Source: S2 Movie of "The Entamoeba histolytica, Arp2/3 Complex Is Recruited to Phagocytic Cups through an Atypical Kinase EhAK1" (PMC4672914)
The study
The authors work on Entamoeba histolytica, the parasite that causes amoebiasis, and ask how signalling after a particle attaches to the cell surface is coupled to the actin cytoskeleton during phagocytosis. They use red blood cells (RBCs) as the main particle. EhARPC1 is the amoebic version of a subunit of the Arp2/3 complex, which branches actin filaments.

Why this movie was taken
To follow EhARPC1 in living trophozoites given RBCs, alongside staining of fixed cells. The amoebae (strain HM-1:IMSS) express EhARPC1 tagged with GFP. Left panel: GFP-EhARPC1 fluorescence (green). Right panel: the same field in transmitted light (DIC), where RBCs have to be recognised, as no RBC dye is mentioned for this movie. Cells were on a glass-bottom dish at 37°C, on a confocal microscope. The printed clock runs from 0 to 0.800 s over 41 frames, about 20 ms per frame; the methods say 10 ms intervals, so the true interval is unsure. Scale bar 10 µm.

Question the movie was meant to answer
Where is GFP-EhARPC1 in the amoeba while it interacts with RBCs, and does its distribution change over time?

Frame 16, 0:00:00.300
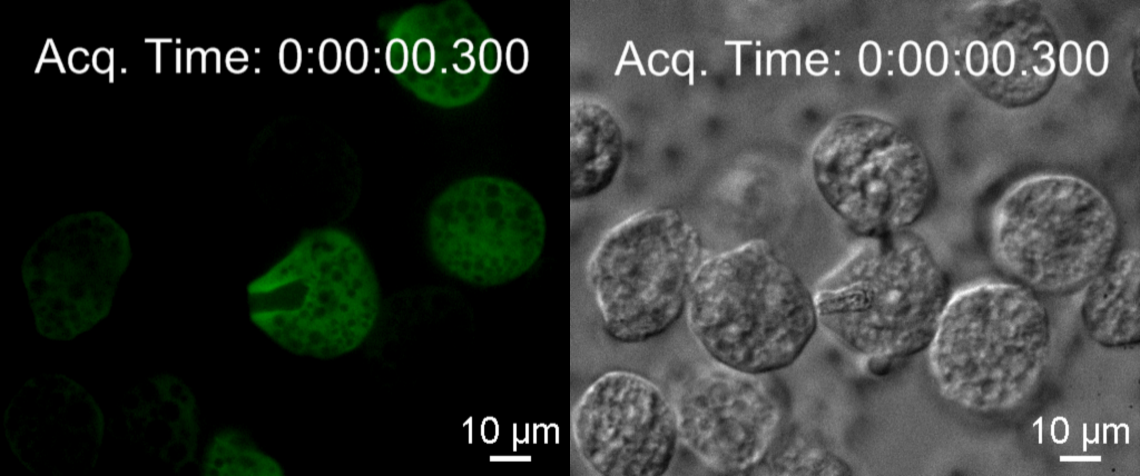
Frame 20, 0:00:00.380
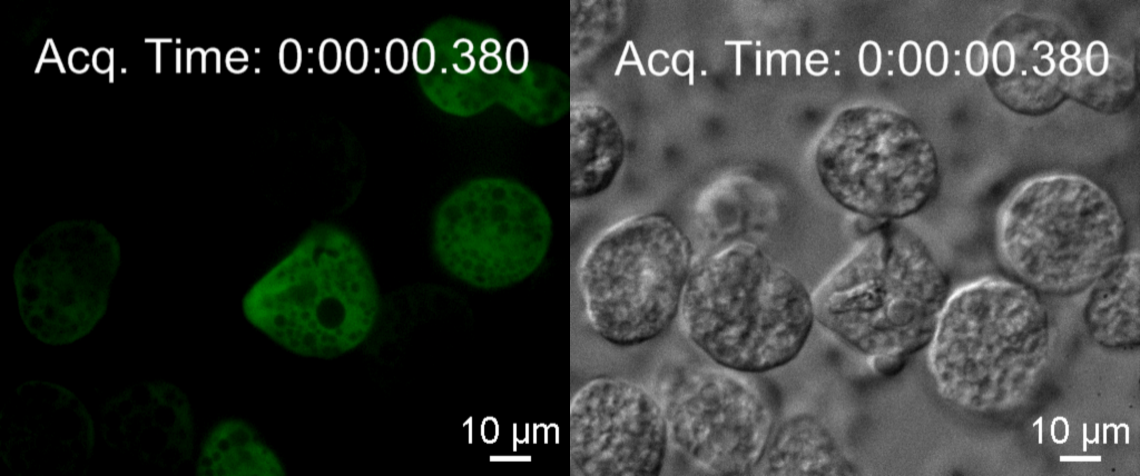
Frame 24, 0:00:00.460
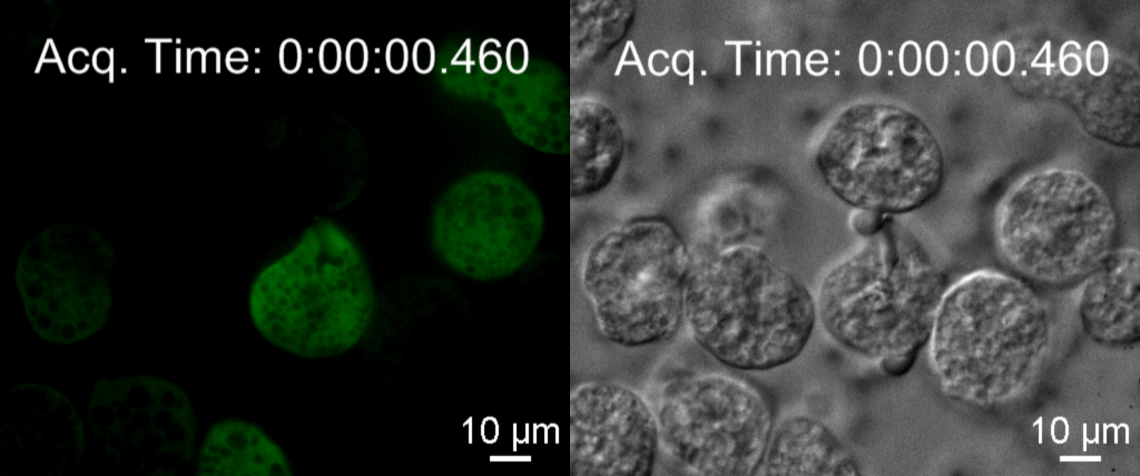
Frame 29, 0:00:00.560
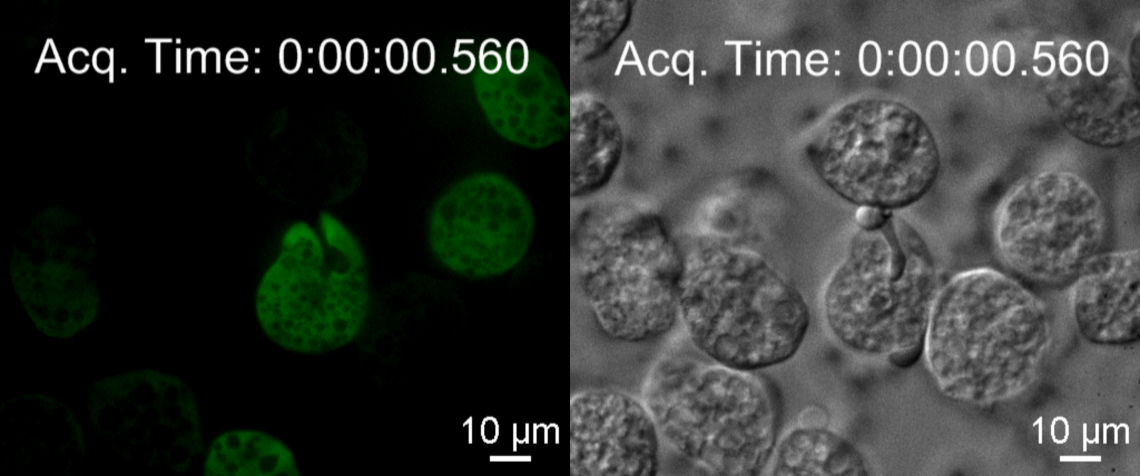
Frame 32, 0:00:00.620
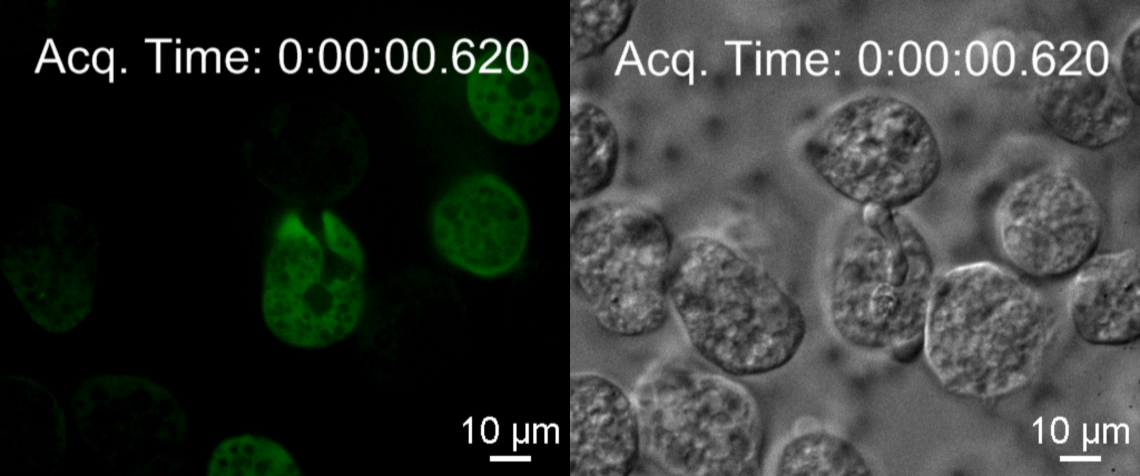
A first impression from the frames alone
GFP-EhARPC1 marks the outer walls and lips but not the deep end of either channel. In two successive uptakes by one cell, signal is high on walls near the mouth (about 1.6-1.7 times the brightest cytoplasm) and not raised at the blind end, although deep membrane also faces cargo. Inference: Arp2/3 recruitment is zoned along the channel, with branched actin extending or closing the rim while another activity deepens the tunnel. The repeat at two sites makes a chance focal effect less likely, but there is no thickness control.

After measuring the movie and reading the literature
Arp2/3 tag marks the feeding channel's mouth
In both feeding channels of one amoeba, a tagged part of the actin-branching machinery was brightest in the lips and walls near the mouth and barely raised at the blind end, a pattern the source paper's stained cells and closing-cup diagram already show.

What cannot be tested here comes first: there is no live free-GFP ratio, no z-stack and no inhibitor, so the cause of the pattern is open. The evidence is two channels in one cell.

The central amoeba takes in two things in turn. The first, granular, is drawn in where it touches a neighbouring amoeba; the second is a red cell stretched between it and another amoeba. I asked where along each channel GFP-EhARPC1, an Arp2/3 subunit, gathers.

The first reader saw this correctly. Walls 15-30 px from the mouth were at 1.42-1.64 times cytoplasm in channel 1 and 1.35-1.54 in channel 2; the deepest membrane was at 1.03-1.12 and 0.84-0.97. The order held in 12 of 12 measured frames. It is a gradient rather than a step: the middle of channel 1 reaches 1.32-1.41, and by a mean rather than a peak its end is still 1.15-1.21. The stated 1.6-1.7 times the brightest cytoplasm is true of 2 of 4 lips; the others reach about 1.4. Nothing is saturated.

The simplest reading is that the lips are pseudopods wrapped round cargo; cargo-free pseudopods in S1 are enriched too. That another activity deepens the tunnel is not tested. Nor is the zoning constant. In S3, one cell taking up CHO cells, GFP lines the cup base as strongly as the sides at first (1.53-1.57 against 1.53-1.77), is missing from it in frames 24-44 (0.91 against 1.72, 21 of 21 frames), and is back in the second attempt (1.72 against 1.84, then 1.38 against 1.41). Base loss looks like a stage or an effect of geometry.

The source paper largely has this. A fixed cell in Fig 2D has EhARPC1 bright at the neck of a closing tunnel and weak round its deep end, while F-actin lines all of it. Fig 5C draws EhARPC1 on only the upper part of a just-closed cup and actin all round. The same diagram colours the base of an open late cup, and the text I read does not mention a bare base. What is left as new is the measured gradient in a still-open channel, in one cell. EhC2B and myosin IB are also known at Entamoeba cup tips, and Dictyostelium cups have Arp2/3 rings at the lip. This is an accurate observation of a known pattern, so I score it low.

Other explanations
1. Vesicle-free cytoplasm only looks brighter because vesicles dilute the interior. For: lips are vesicle-free. Against: ratio persists against local-maximum and 99th-percentile cytoplasm; GFP alone shows no obvious cup enrichment in S2E Fig (1 fixed cell, by eye). No live GFP-alone movie exists here. 15% as main cause.
2. Labelled base outside the optical section. For: single plane; lumens drift in and out of focus. Against: both blind ends are sharply outlined for several frames without a bright line. 10-15%.
3. Bleaching, saturation or splicing. Against: a check. <2%.
4. A fixed rim zone with a distinct base machinery (the reader's view). For: actin lines the deep tunnel where EhARPC1 is weak (Fig 2D). Against: S3 base is labelled in three stages; no other nucleator or motor imaged. 15%.
5. Cargo 1 is a bite of the touching amoeba, not an RBC: granular and drawn from the contact point, unlike the smooth dumbbell RBC in channel 2. Unproven; no cargo dye. If so, the two channels are different kinds of uptake.
(Rivals overlap, so figures need not sum to 1.)

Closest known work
Nearest: PMC4672914 (source, opened). Same protein and cells; zoning visible in Fig 2D and drawn in Fig 5C for closing cups. Left as new: only the measured gradient in a channel that is still open, in 1 cell.
PMC7197785 (EhC2B, passages opened): actin nucleator at advancing tips of phagocytic and trogocytic cups; authors liken it to EhAK1 and EhARPC1. Different protein.
PMC6396940 (EhFP10, passages opened): EhMyosin IB and EhFP10 at the tips of cups, actin at tip and base. Same tip/base split, different proteins.
PMC5524646 (EhAGCK1, passages opened): kinase along trogocytic tunnels, lost from trogosomes; no Arp2/3 zoning in the passages read.
PMC6541287 (EhP3, passages opened): EhARPC1 not recruited when EhP3 is reduced; no zoning in the passages read.
PMC7614961 (Dictyostelium macropinocytosis, passages opened): SCAR/WAVE and Arp2/3 ring at the lip, formins proposed at the base. Other organism, fluid uptake.
PMC7416115, PMC5154761 (search abstracts only): protrusive ring round a non-protrusive cup interior.

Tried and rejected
Fixed rim-only zoning: rejected, S3 base labelled in frames 5-23, 66-79 and 80-92. Saturation, splice: rejected. Vesicle dilution as full cause: unlikely, not excluded. 1.6x on every lip: rejected, 2 of 4. Claim that deepening does not need Arp2/3 at the base: dropped, untested. S3 segmentation is crude (cargo threshold, cell partly leaving the frame, 3.9% of above-threshold pixels saturated), so its numbers are supportive only.

